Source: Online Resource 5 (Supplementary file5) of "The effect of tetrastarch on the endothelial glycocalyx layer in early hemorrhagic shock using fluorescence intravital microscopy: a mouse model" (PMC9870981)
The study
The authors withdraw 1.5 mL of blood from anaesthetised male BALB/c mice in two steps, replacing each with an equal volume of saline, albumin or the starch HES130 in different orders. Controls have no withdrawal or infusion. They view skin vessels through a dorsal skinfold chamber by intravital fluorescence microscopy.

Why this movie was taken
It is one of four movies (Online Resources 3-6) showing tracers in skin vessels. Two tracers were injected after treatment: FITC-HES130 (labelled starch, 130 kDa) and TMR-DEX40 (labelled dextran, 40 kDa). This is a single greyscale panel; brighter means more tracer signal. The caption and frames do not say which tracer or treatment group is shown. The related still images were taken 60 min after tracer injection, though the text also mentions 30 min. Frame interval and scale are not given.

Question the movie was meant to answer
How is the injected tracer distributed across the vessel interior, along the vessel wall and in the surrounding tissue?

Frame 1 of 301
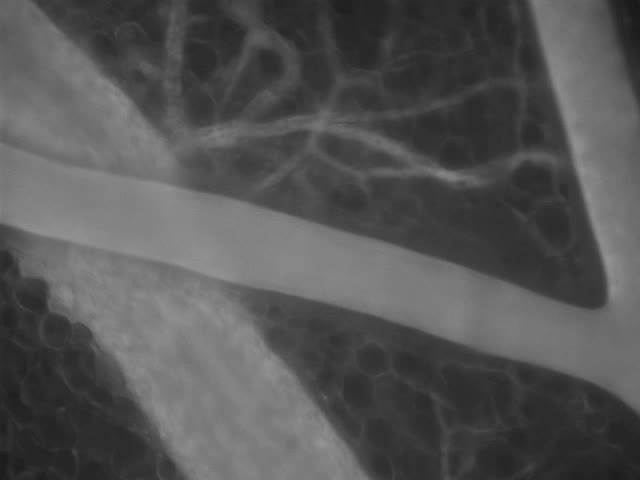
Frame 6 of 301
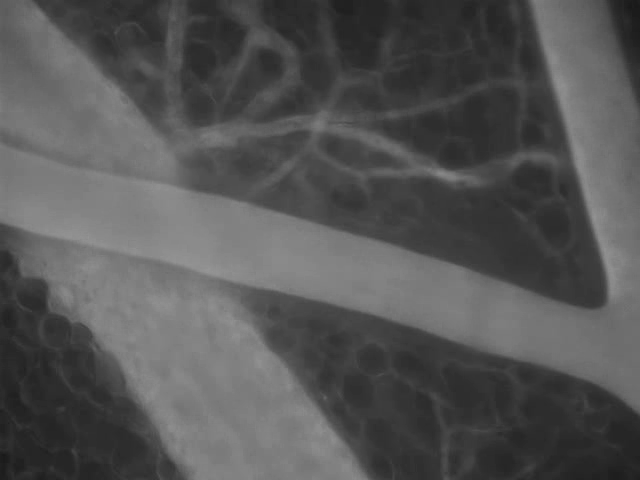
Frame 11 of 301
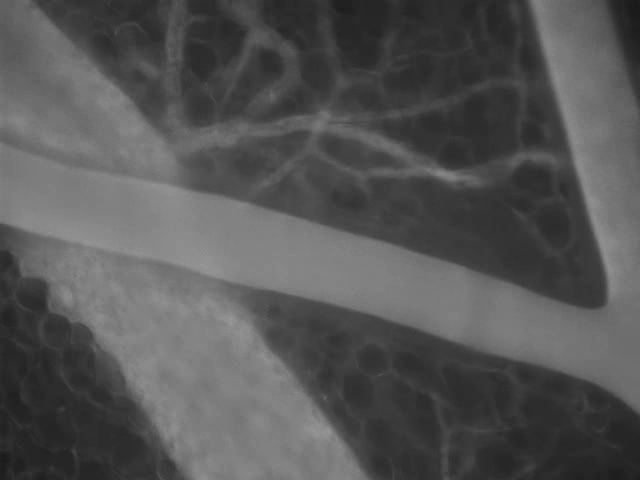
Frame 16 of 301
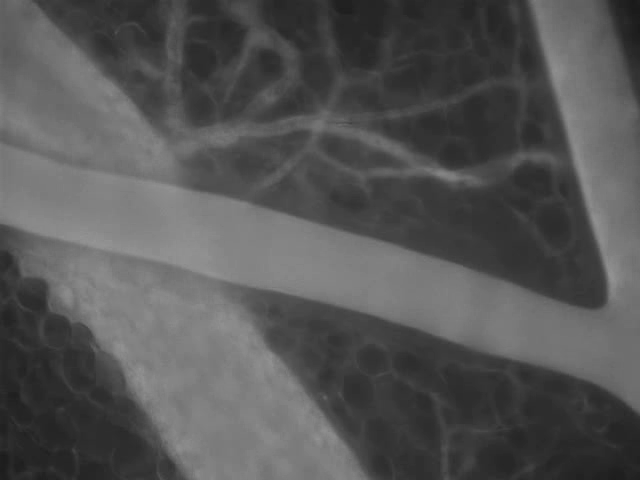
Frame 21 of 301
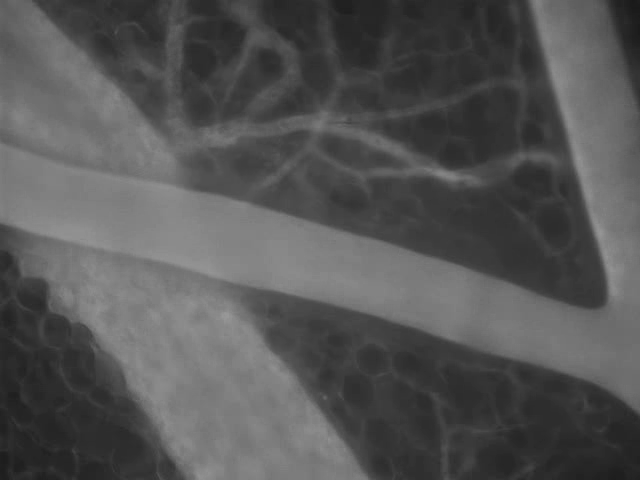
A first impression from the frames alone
Dim arteriolar edges here, bright edges in the companion recording. The arteriole's edges are 2-5% dimmer than its axis here and 4-9% brighter in the companion, by the earlier measurements. If the two files show the two tracers, either the tracers sit differently at the wall or the same cell-poor plasma layer looks different at the two wavelengths. From established optics, haemoglobin absorbs TMR's excitation band more strongly than FITC's, so cell-rich core plasma should look darker with TMR and the rim brighter. My guess is that this movie is FITC-HES130 and the companion TMR-DEX40. In that case a bright rim could arise with no glycocalyx binding, which bears directly on how such images are read.

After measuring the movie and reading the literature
Bright vessel rim may not mean starch binding
In one saline-treated mouse the labelled starch brightens the edge of a skin arteriole while labelled dextran does not, as the authors say, but a simple optical model without any starch stuck to the wall reproduces the pattern, so the image alone cannot show binding.

The files cannot separate polymer from dye: every starch molecule carries FITC and every dextran carries TMR. Dye swap, dye-free recording, varied haematocrit and filter details are all missing. What follows separates what is seen from what is inferred.

Seen: in one arteriole of one saline-treated mouse, the edge is dimmer than the axis in this movie (rim/axis about 0.90, above 1 in 0 of 301 frames) and brighter in Online Resource 3 (1.04, above 1 in 301 of 301). Along the vessel the bright rim holds in 10 of 12 blocks and fades in the second half. Registration is within 0.25 px, without saturation.

The paper already reports this. Its caption file names Online Resource 3 as FITC-starch and this movie as TMR-dextran, and states the same contrast (Fig. 9). The same laboratory earlier showed it with a 70 kDa starch. The first reader guessed the dyes the wrong way round, so their simple prediction of a brighter TMR rim fails in sign.

Their broader worry survives as a possibility. A model with an absorbing red-cell core, a clear plasma layer, tissue background and no wall label reproduces the rims in 4 of 4 movies. It still does so when FITC is absorbed no more than TMR, when both vessels share one layer thickness, and in each vessel half separately. A wall ring without absorption fits worse in 4 of 4. The model has about 20 parameters, underpredicts the saline rim slightly, and did not always converge when a wall term was added; a wall label is therefore unnecessary but not excluded.

Second, absence of a rim after HES is weak evidence. Starch plasma stands 14 counts above tissue in the saline vessel and 29 in the HES vessel; the saline excess placed on the HES lumen gives 0.988, not a visible rim. Against full masking, the excess itself halves, from 5.8 to 3.1 counts. This is one vessel per group with unknown gain.

Third, the paper's electron microscopy disagrees with the rim in 3 of 6 groups: controls and NS-ALB have rims without label, HES-NS has the strongest label without a rim.

Against the optical reading: the excess peaks just inside the edge, controls show a rim although interstitial starch is low, the filmed saline group is weakly positive by electron microscopy, and starch coats isolated rat aorta.

Verdict: a real, published observation; a wrong dye guess; an optical alternative that is sufficient in two vessels but causally untested.

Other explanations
1. FITC-HES130 held at the glycocalyx, blocked by unlabelled HES (the authors' reading). For: the excess peaks inside the lumen edge; Fig. 9 shows rims in 4 of 4 no-HES groups and calls none in 2 of 2 HES groups; the same laboratory saw the same with FITC-HES70; labelled HES coats isolated rat aorta; EM is weakly positive in NS-NS, the group filmed here. Against: EM mismatch in 3 of 6 groups; tail about 20 px inward (though blur contributes); not required by the fits. About 35%, and it may coexist with the optical effect.

2. Masking by brighter plasma after HES. SEEN in 1 pair: FITC lumen-minus-tissue is 14 counts in NS-NS and 29 in HES-NS; the NS-NS excess placed on the HES-NS lumen gives rim/axis 0.988, so it would not be visible as a rim; the HES-NS excess on the NS-NS lumen gives 1.002. Against masking alone: the excess in counts halves (5.8 to 3.1). Gain is unknown.

3. Green autofluorescence of the arterial wall. No dye-free recording; the excess peaks inside the TMR edge, which argues mildly against it. About 10%.

4. The reader's simple haemoglobin argument. Wrong sign for the dyes as identified. Filter bands were not found in the passages read; from established spectra the sign depends on them, and equal absorption in both channels suffices in the model.

5. Misregistration, saturation, drift or flicker. Excluded as the cause of the sign change: constant in 301/301 frames, offset about 0.25 px. A small chromatic focus difference is not excluded.

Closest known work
Nearest opened: PMC9870981 (source) and PMC6992552 (opened by passages). The latter, from the same laboratory and model, reports FITC-HES70 on the inner wall in C, NS and NS-A but uniform after HES130, with TMR-DEX40 uniform: same pattern and same dye/polymer confounding, different starch size.

PMC8140106 (opened by passages): FITC-HES130 and FITC-HES200 lie on the endothelium of isolated rat aorta, against a uranine control. This supports real adhesion without blood absorption, but ex vivo in a large artery.

Not opened, abstracts only: PMC5538239 (glycocalyx depth varies with imaging method by over an order of magnitude), PMC5864934 (arteriolar cell-free layer after glycocalyx degradation), PMC13540261 (absorption bias in dual-colour multiphoton brain imaging).

What is left as new: measured profiles, the no-binding optical fit and the masking calculation, on one vessel pair per group.

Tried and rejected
- The first forward model had its radius stuck by discretised geometry; replaced by analytic chords. In that flawed fit a wall term was needed in both NS-NS movies; this vanished after the correction.
- In a check some nested fits with a wall term cost slightly more than those without (for example 0.0384 v 0.0346), a sign of incomplete convergence; they are not used to exclude a wall label.
- Temporal variance as a static-wall test: FITC rim and axis CV 0.037 v 0.030, limited by MPEG compression; no conclusion.
- OR4's right edge above 1 (1.016) reflects tilt, at least in part; folded it is 0.958.
- Venule and large-vessel sections are qualitative only. In NS-NS some show FITC edge brightening; in the HES-NS venule FITC and TMR are nearly proportional.
- Fig. 9 pixels were viewed, not measured.
- Four searches on absorption, plasma-layer optics or wall autofluorescence returned no paper on this artefact.

